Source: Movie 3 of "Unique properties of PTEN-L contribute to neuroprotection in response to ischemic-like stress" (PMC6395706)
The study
The authors remove endogenous PTEN from cultured mouse cortical neurons (conditional PTEN knockout, Cre delivered by lentivirus) and replace it with one tagged variant at near-normal levels: PTEN, the longer form PTEN-L, or PTEN-L carrying a nuclear import sequence (NLS). They then apply ischemic-like stress, compare where the variants are in the cell, and test cell survival.

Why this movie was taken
It is the control with PTEN-L NLS:EGFP, a construct designed to be exclusively nuclear. Green is EGFP fused to this protein; the mCherry channel from the Cre virus is not shown. Live neurons at day 9 in culture received 50 µM glutamate and were imaged by spinning-disk confocal (60x) every 10 min for 90 min; the 10 frames fit 0 to 90 min. Single panel, with no printed clock or scale bar. Z-stacks were taken; whether this is one plane or a projection is not stated.

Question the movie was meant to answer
Where in the neurons is the NLS-tagged PTEN-L signal, and does its distribution change or stay the same after glutamate?

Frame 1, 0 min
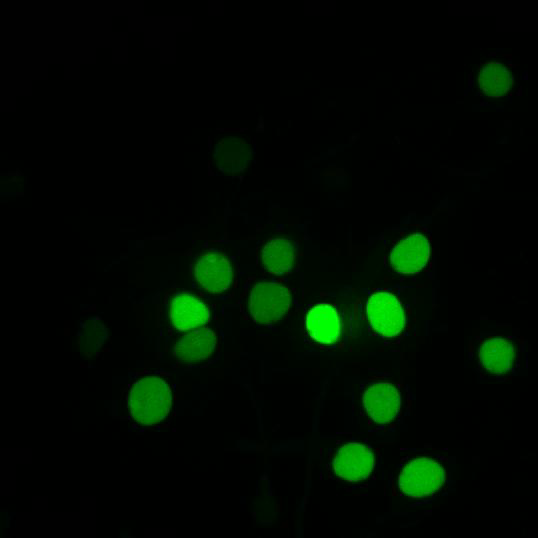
These cultured cortical neurons have had their own PTEN removed by Cre and now carry PTEN-L fused to a nuclear import sequence and EGFP. PTEN normally dephosphorylates the membrane lipid PIP3, which restrains PI3K-Akt survival signalling. PTEN-L is the same enzyme with an N-terminal extension of 173 amino acids (PMC6952770). The added sequence should recruit importins, which carry the protein through nuclear pores until RanGTP releases it inside, so steady import keeps the cytoplasm depleted.

Glutamate at 50 µM should open NMDA receptors and drive calcium into the neurons, mimicking part of ischemic stress. The test is whether the nuclear pool stays put when the cell is stressed this way.

At the start, import and retention have concentrated the protein in the nuclei: fourteen bright, sharply bounded ovals and a few dim ones carry nearly all the EGFP signal, while somata and neurites are almost dark apart from very faint process-like traces. The protein fills most nuclei fairly evenly, with no prominent foci, though the brightest nucleus is saturated and could hide some. Its level differs widely between neurons, probably because of unequal viral expression, although focal depth could contribute. The haze between the two bright neighbouring nuclei could be weak cytoplasmic protein or out-of-focus light. The rounded, intact nuclear outlines show no sign of collapse yet.

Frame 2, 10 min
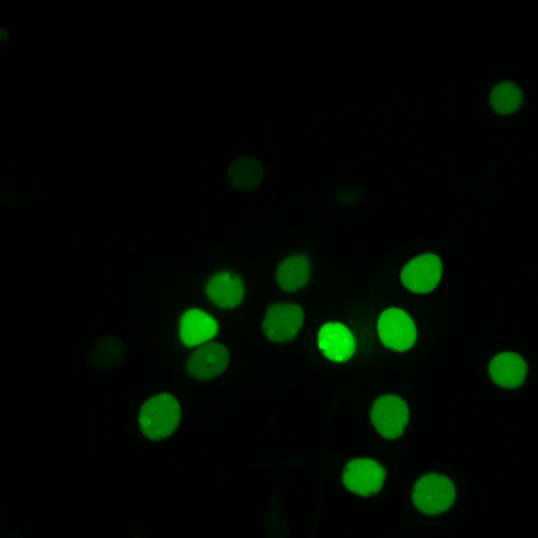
The neurons keep PTEN-L NLS:EGFP inside their nuclei through the first 10 minutes. Nuclear edges stay sharp and neither somata nor neurites gain signal, so import and the nuclear-envelope barrier are apparently still working despite the expected calcium load.

Within several nuclei, the protein is less evenly spread. The brightest nucleus now shows two intense patches near its rim, a few others contain a small bright spot, and some have tiny dark gaps. The protein may be gathering at nuclear subdomains, such as chromocenters or nucleoli, and being excluded from others, perhaps as calcium and ionic changes begin to alter chromatin. However, the whole field has shifted, so a change of focal depth could be exposing structure that was already there, and the brightest nucleus was saturated at the start, which would have hidden its patches. One nucleus already had a faint spot.

All the bright nuclei dim somewhat. The lower-right one loses most, about 30%, but its soma stays as dark as before. Without cytoplasmic gain this does not show export, and focus or bleaching could explain it. No nucleus has clearly shrunk or collapsed.

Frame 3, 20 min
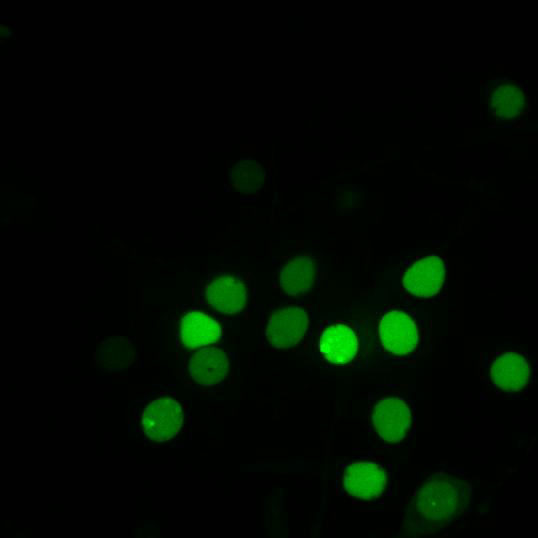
One neuron, at the lower right, has lost its nuclear confinement of PTEN-L NLS:EGFP within a single 10-minute interval. Its nucleus dims by about a third while its soma and the base of a process fill with protein. This paired loss and gain points to real redistribution rather than a focus change. PTEN-L plus EGFP should be too large to diffuse freely through intact pores, so the barrier has probably become leaky, perhaps through calcium overload, with energy loss weakening Ran-driven import. Calpain is known to cleave pore proteins in calcium-overloaded motor neurons (PMC5206745). Active export or cleavage into a smaller EGFP fragment remains possible. The nucleus is still brighter than the cytoplasm and keeps a small central spot. The filled soma suggests the plasma membrane still holds large proteins. Small beads have appeared beside this neuron, possibly swollen neurites filling with escaped protein.

The upper-right neuron may be starting too: a faint cap of soma appears along one side of its still-bright nucleus. The lower-left neuron brightens a rim spot strongly while its diffuse nuclear pool and dark soma are unchanged, so protein can concentrate locally in a nucleus that has not leaked. The other nuclei stay sharply bounded, so neurons evidently differ in vulnerability. The rim patches in the brightest nucleus persist, favouring subnuclear structure over a passing response.

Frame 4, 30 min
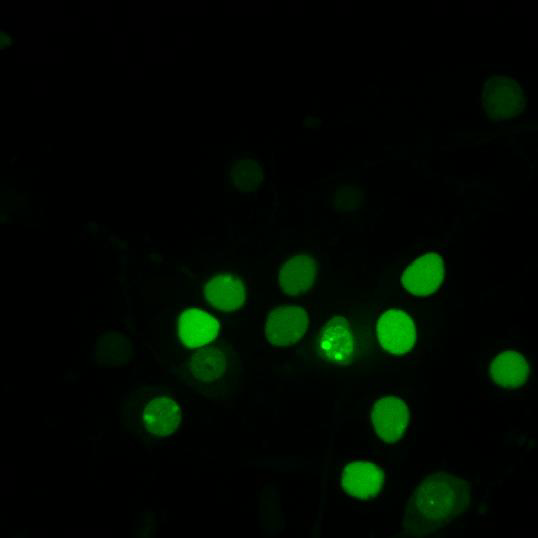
Loss of nuclear confinement is spreading neuron by neuron. The neuron with the rim patches loses over a third of its diffuse nuclear PTEN-L NLS:EGFP, while protein appears in its narrow soma, chiefly as a cap at one end of the nucleus. Its two patches remain as bright foci in a granular nucleus. They were there before the loss, so a mobile pool has probably escaped while a bound or aggregated fraction, formed earlier, stays behind.

Two neurons at the left show the same pairing: their nuclei dim and shrink slightly as faint somatic halos appear. The upper-right neuron completes the change hinted at 10 minutes earlier: its nucleus falls by nearly half while its soma roughly doubles in signal within a crisp outline, so this is redistribution rather than defocus.

The first neuron to leak still holds protein in its soma, supporting an intact plasma membrane there. Beaded strands also become visible beyond the left-hand cells, probably neurites swelling into varicosities, a known effect of excessive glutamate receptor activation (PMC12502544), though debris is possible.

Most other bright nuclei remain sharply bounded, so bleaching cannot explain these losses. The staggered timing suggests each neuron crosses its own threshold, perhaps of calcium or energy failure; leaky pores, failed import and export remain unresolved.

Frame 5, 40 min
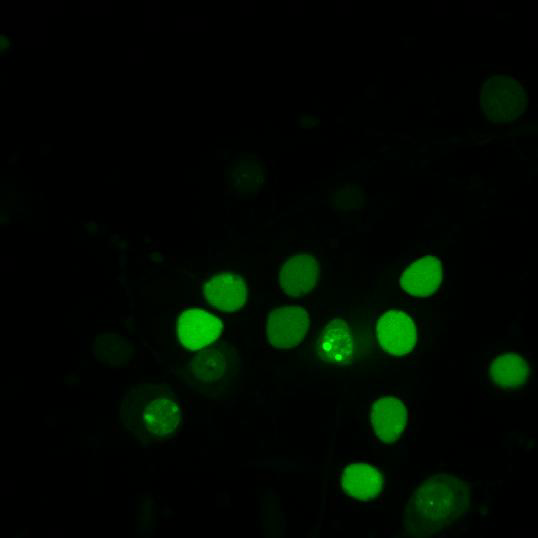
The leak now deepens in neurons that had already begun losing nuclear confinement, and one more probably joins them. In the lower-left neuron, PTEN-L NLS:EGFP drains further from the nucleus while its soma, which surrounds an off-centre nucleus, fills more clearly. The nucleus is granular with two main foci, like that of the rim-patch neuron. In both cells the foci brightened while the nucleus was still full, so they are not simply uncovered by the escape of a mobile pool: protein gathered first, perhaps on altered chromatin, and the mobile remainder then left. The change takes at least two intervals, so the barrier is probably partly permeable, or import is failing, rather than the envelope rupturing suddenly.

The neuron beneath the brightest left nucleus also equilibrates further, keeping a small central structure. A dim upper-centre nucleus loses about a third of its signal and spreads into a broader, faint outline with tiny spots, probably another leak. The upper-right neuron dims and its filled outline widens, which fits swelling of the cell diluting the protein.

The lower-right neuron holds roughly steady. Most bright nuclei stay sharply bounded, so susceptibility remains cell-specific.

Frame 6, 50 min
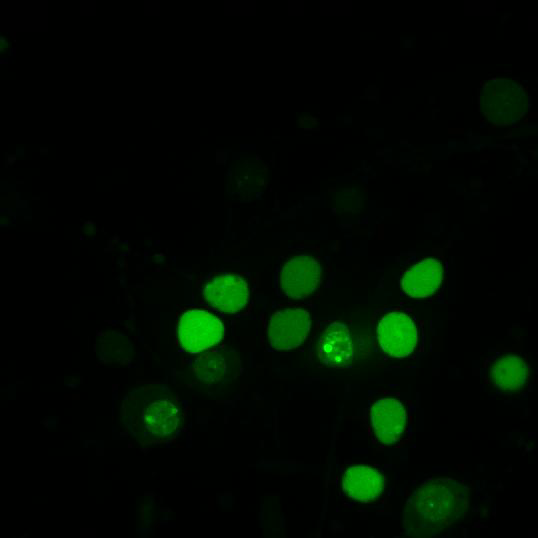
No bright intact neuron newly loses nuclear confinement over this interval, and the lower-left, lower-right and lowest-left-cluster leaks pause: PTEN-L NLS:EGFP in their somata and nuclei barely changes, with the nucleus still brighter than the cytoplasm. The mobile pool may have nearly equilibrated there, leaving what is bound, aggregated or weakly imported.

Other neurons are still changing. The dim upper-centre neuron loses more nuclear signal while its faint soma-like outline broadens again, now leaving little doubt that it has leaked. In the granular neuron, the protein-filled cap at one end of the soma fades and the nucleus contracts slightly. Its two large foci keep their relative positions and size, which favours a fixed fraction over protein in transit.

The somata have not emptied, so these neurons' plasma membranes probably still hold large proteins. The other bright nuclei remain full after 50 minutes in glutamate. One of them, the upper-left nucleus, is brighter and patchier, with a new dark gap, although its soma stays dark; chromatin rearrangement or better focus could explain this. The NLS thus still confines the protein in most of the brightly labelled neurons, and the losses so far fall in a vulnerable subset.

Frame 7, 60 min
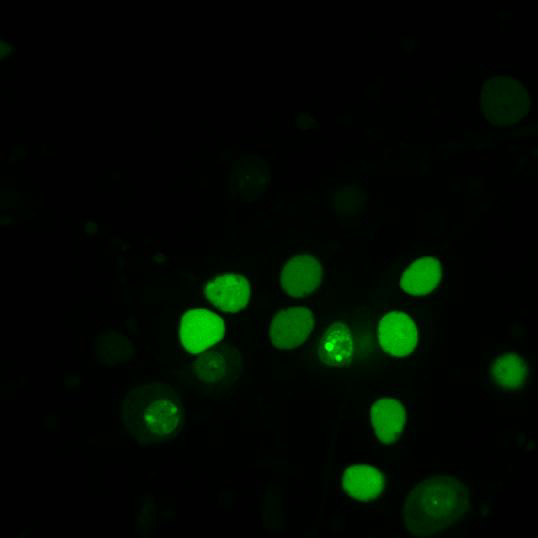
The leaking neurons resume their decline. The lower-right nucleus loses roughly another 10-20% of its PTEN-L NLS:EGFP while its soma keeps its level, so the pause seen before was not a final equilibrium. That neuron also changes shape: the angular soma with a process base begins to round up, and protein now fills a flank of the cell that was dark. The upper-right neuron keeps dimming as its filled outline widens, consistent with swelling. In the granular neuron the nucleus contracts further around its two foci, and the cap at one end of the soma fades while the other end fills.

None of the leaking neurons recovers, and no bright intact neuron newly loses confinement. The intact nuclei hold their signal almost constant, so bleaching cannot account for these declines. One of them, above the lowest bright nucleus, now shows a small dark notch at its lower rim, near a brighter spot seen before. This could be a local chromatin change or a slight focus shift, but it is not a leak.

The onsets clustered between about 20 and 40 minutes, so a susceptible subset failed early while the rest probably buffer calcium or sustain energy better; ATP responses to glutamate do vary between neurons in culture (PMC4740490).

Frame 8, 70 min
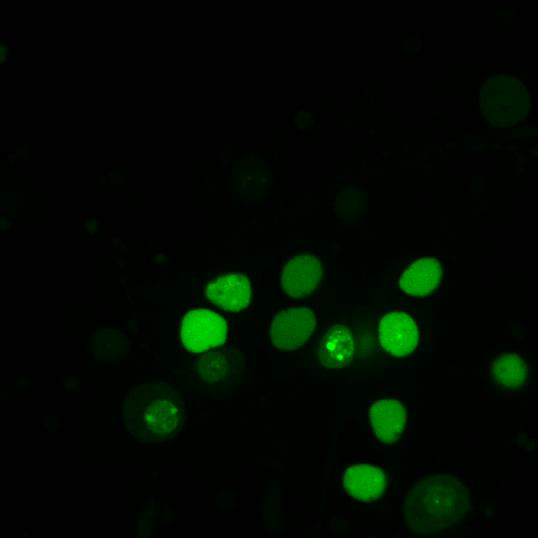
The leaking neurons go on changing while the intact ones hold. The lower-right nucleus fades by roughly another 5-13% toward the level of its soma, which stays filled and rounds up further; nuclear signal was about 2.5 times somatic when the leak began and is now nearer twice. The remaining gradient suggests that binding, aggregation or residual import still opposes the leak. Without a bleaching or import test, these cannot be separated. The lower-left neuron keeps its nucleus, foci and filled soma almost unchanged.

The granular neuron rearranges: its nucleus shrinks again, and the surrounding PTEN-L NLS:EGFP now fills the opposite end of the soma from where it first appeared, as if the cell body is being remodelled around a condensing nucleus. Its two large foci persist, about 40 minutes after the diffuse pool fell.

The intact neuron to its right develops a distinct bright spot near the centre of its full nucleus. In the neuron above the lowest bright nucleus, the dark notch persists while the nuclear edge stays sharp and the soma dark. This favours a local indentation or excluding region, perhaps from rearranged chromatin, over a breach in the envelope. No bright intact neuron leaks, and none of the leaking ones recovers.

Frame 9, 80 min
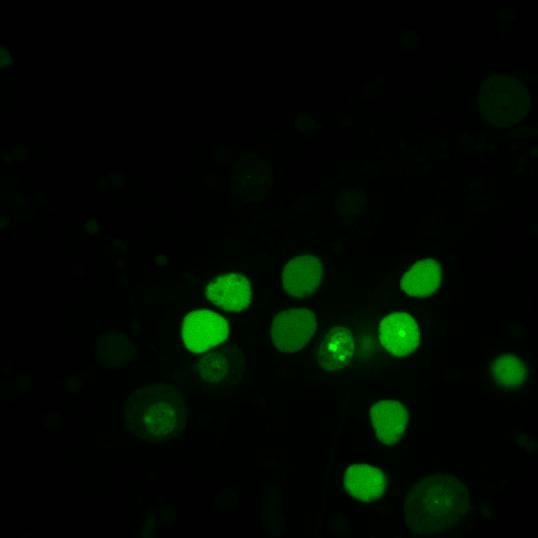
The lower-left neuron takes a second step. Its nucleus loses about a fifth or more of its remaining PTEN-L NLS:EGFP and its bright foci collapse into a faint spot, while its soma keeps its level and becomes smoothly round. The foci, steady for half an hour, may be dissolving as the cell rounds up. The nucleus could instead have moved out of the focal plane, but neighbouring nuclei keep their sharpness, so a field-wide focus shift is unlikely.

One intact neuron, to the right of the granular nucleus, intensifies its central spot into a compact bright focus. Its nucleus stays full and its soma dark, so this is not the unmasking of a bound fraction by leakage. It recalls the rim patches that formed in the now-granular nucleus before that cell leaked, though one resemblance does not predict a leak.

The granular nucleus keeps its foci while protein spreads further into one end of its soma. The upper-right neuron dims again as its outline widens. The neuron above the lowest bright nucleus keeps a concave lower rim, though the notch is less dark. No bright intact neuron loses nuclear confinement of the protein, and the leaking neurons neither recover it nor empty their somata.

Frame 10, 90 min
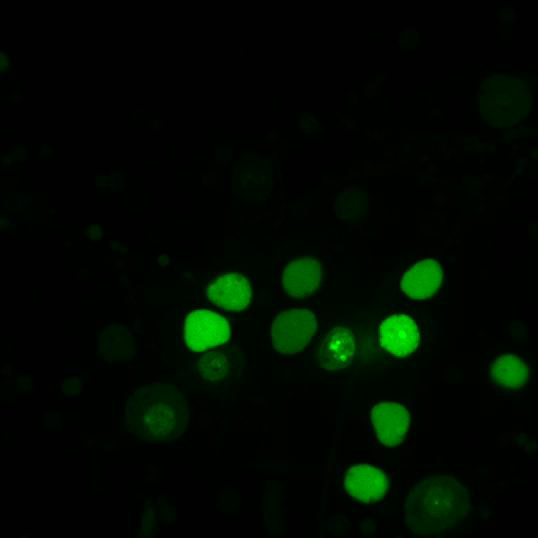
The neurons end the 90 minutes with no new clear loss of nuclear confinement. The lower-left and lower-right neurons still hold PTEN-L NLS:EGFP in rounded somata around a brighter nucleus, so neither re-import nor loss from the cell is evident. The lower-left nucleus dims a little more and its former foci stay gone.

The neuron to the right of the granular nucleus changes most. Its nucleus brightens by about 14% and shrinks slightly, its outline turns scalloped, and the central focus broadens, saturated, among new patches. Most intact nuclei brighten by only about 5% or less, so a focus shift alone is a weak explanation; the nucleus may be starting to condense. It resembles the granular neuron before it leaked, but its soma is still dark. The gaps in the upper-left nucleus soften, which could be focus. The granular nucleus keeps its bright foci, the upper one now partly divided.

Overall, the NLS holds the protein in most brightly labelled nuclei through glutamate exposure, while a subset began to release it mainly between 20 and 40 minutes and then kept equilibrating, rounding or swelling at different rates. Nuclear confinement is therefore robust but not absolute. Without untreated neurons or a death marker here, neither glutamate as the cause nor these cells' survival can be settled.

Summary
Importins should carry PTEN-L NLS:EGFP into the nucleus, and RanGTP should release it there, so steady import keeps the soma depleted. At 0 min nearly all the signal is nuclear. Glutamate should load the neurons with calcium and drain their energy, testing this confinement.

Neurons respond individually. The lower-right neuron loses confinement by 20 min, its nucleus dimming as its soma fills, and the upper-right one is just starting. Others follow by 30–50 min, so six of seventeen labelled neurons redistribute the protein, while nine bright ones keep full nuclei and dark somata to 90 min; two are too dim to judge. A leaky nuclear barrier or failing import is probable. In the companion movie of PTEN-L without the NLS, somatic protein floods into nuclei after glutamate, in some cells within 10–20 min. Opposite movements of the two constructs favour a general loss of the barrier over selective export, but cleavage of the tag is not excluded.

No bright neuron newly loses confinement after 40 min, and none recovers, but there is no true plateau. The lower-right nucleus falls from about 2.5 to about 2 times its soma between 50 and 90 min, the lower-left nucleus drops again at 80 min, and the upper-right cell dims as it widens. Intact nuclei barely fade after 40 min, so bleaching does not explain this. The filled somata suggest plasma membranes still retain large protein.

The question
PTEN-L NLS:EGFP is overwhelmingly nuclear at 0 min and stays so in nine of fourteen brightly labelled neurons through 90 min. It is not exclusively nuclear in every neuron after glutamate: the lower-right neuron shows somatic protein at 20 min; the upper-right, the lower-left, the one beneath the brightest left nucleus and the granular one do by 30 min; and the dim upper-centre neuron by 40–50 min, less securely because it is faint.

The movie answers where the protein is clearly, and whether its distribution changes partly. Change is visible, but without untreated neurons it cannot be assigned to glutamate, and one movie does not establish its frequency.

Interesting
1. Leaking neurons change shape. The lower-right soma goes from angular with a process base (20 min) to rounded (60–90 min) at a nearly constant visible area, the upper-right cell's filled outline widens by about a quarter (30–80 min), and the lower-left and granular nuclei shrink by roughly a third. This could mean somatic swelling with nuclear condensation, as in excitotoxic injury. Moderately sure; focus matters. Test with a volume dye, a DNA dye and a membrane-impermeant death dye.

2. Bright foci form before the leak, not because of it. They appear in the granular neuron at 10 min and the lower-left one by 20 min, while both nuclei are still full; the first keeps them to 90 min, the second loses them at 80 min. The intact neuron right of the granular one forms a focus from 70 min. They could be a chromatin-bound or aggregated pool. Confident of the order in the lower-left neuron, less so in the granular one, which was saturated at 0 min; unsure of their nature. Test with FRAP and chromocenter and nucleolar markers, using NLS:EGFP alone as control.

3. Small beads appear beside the lower-right neuron at 20 min and along strands beyond the left-hand cells at 30 min, as somata fill, and rounded bodies become more numerous by 90 min. They could be varicose neurites receiving escaped protein, as dendrites bead under excess glutamate receptor activation (PMC12502544), or debris. Moderate confidence for the beads on strands, low for the rest. Test with a neurite fill and an NMDA receptor blocker, which should also show whether the nuclear loss needs glutamate signalling.

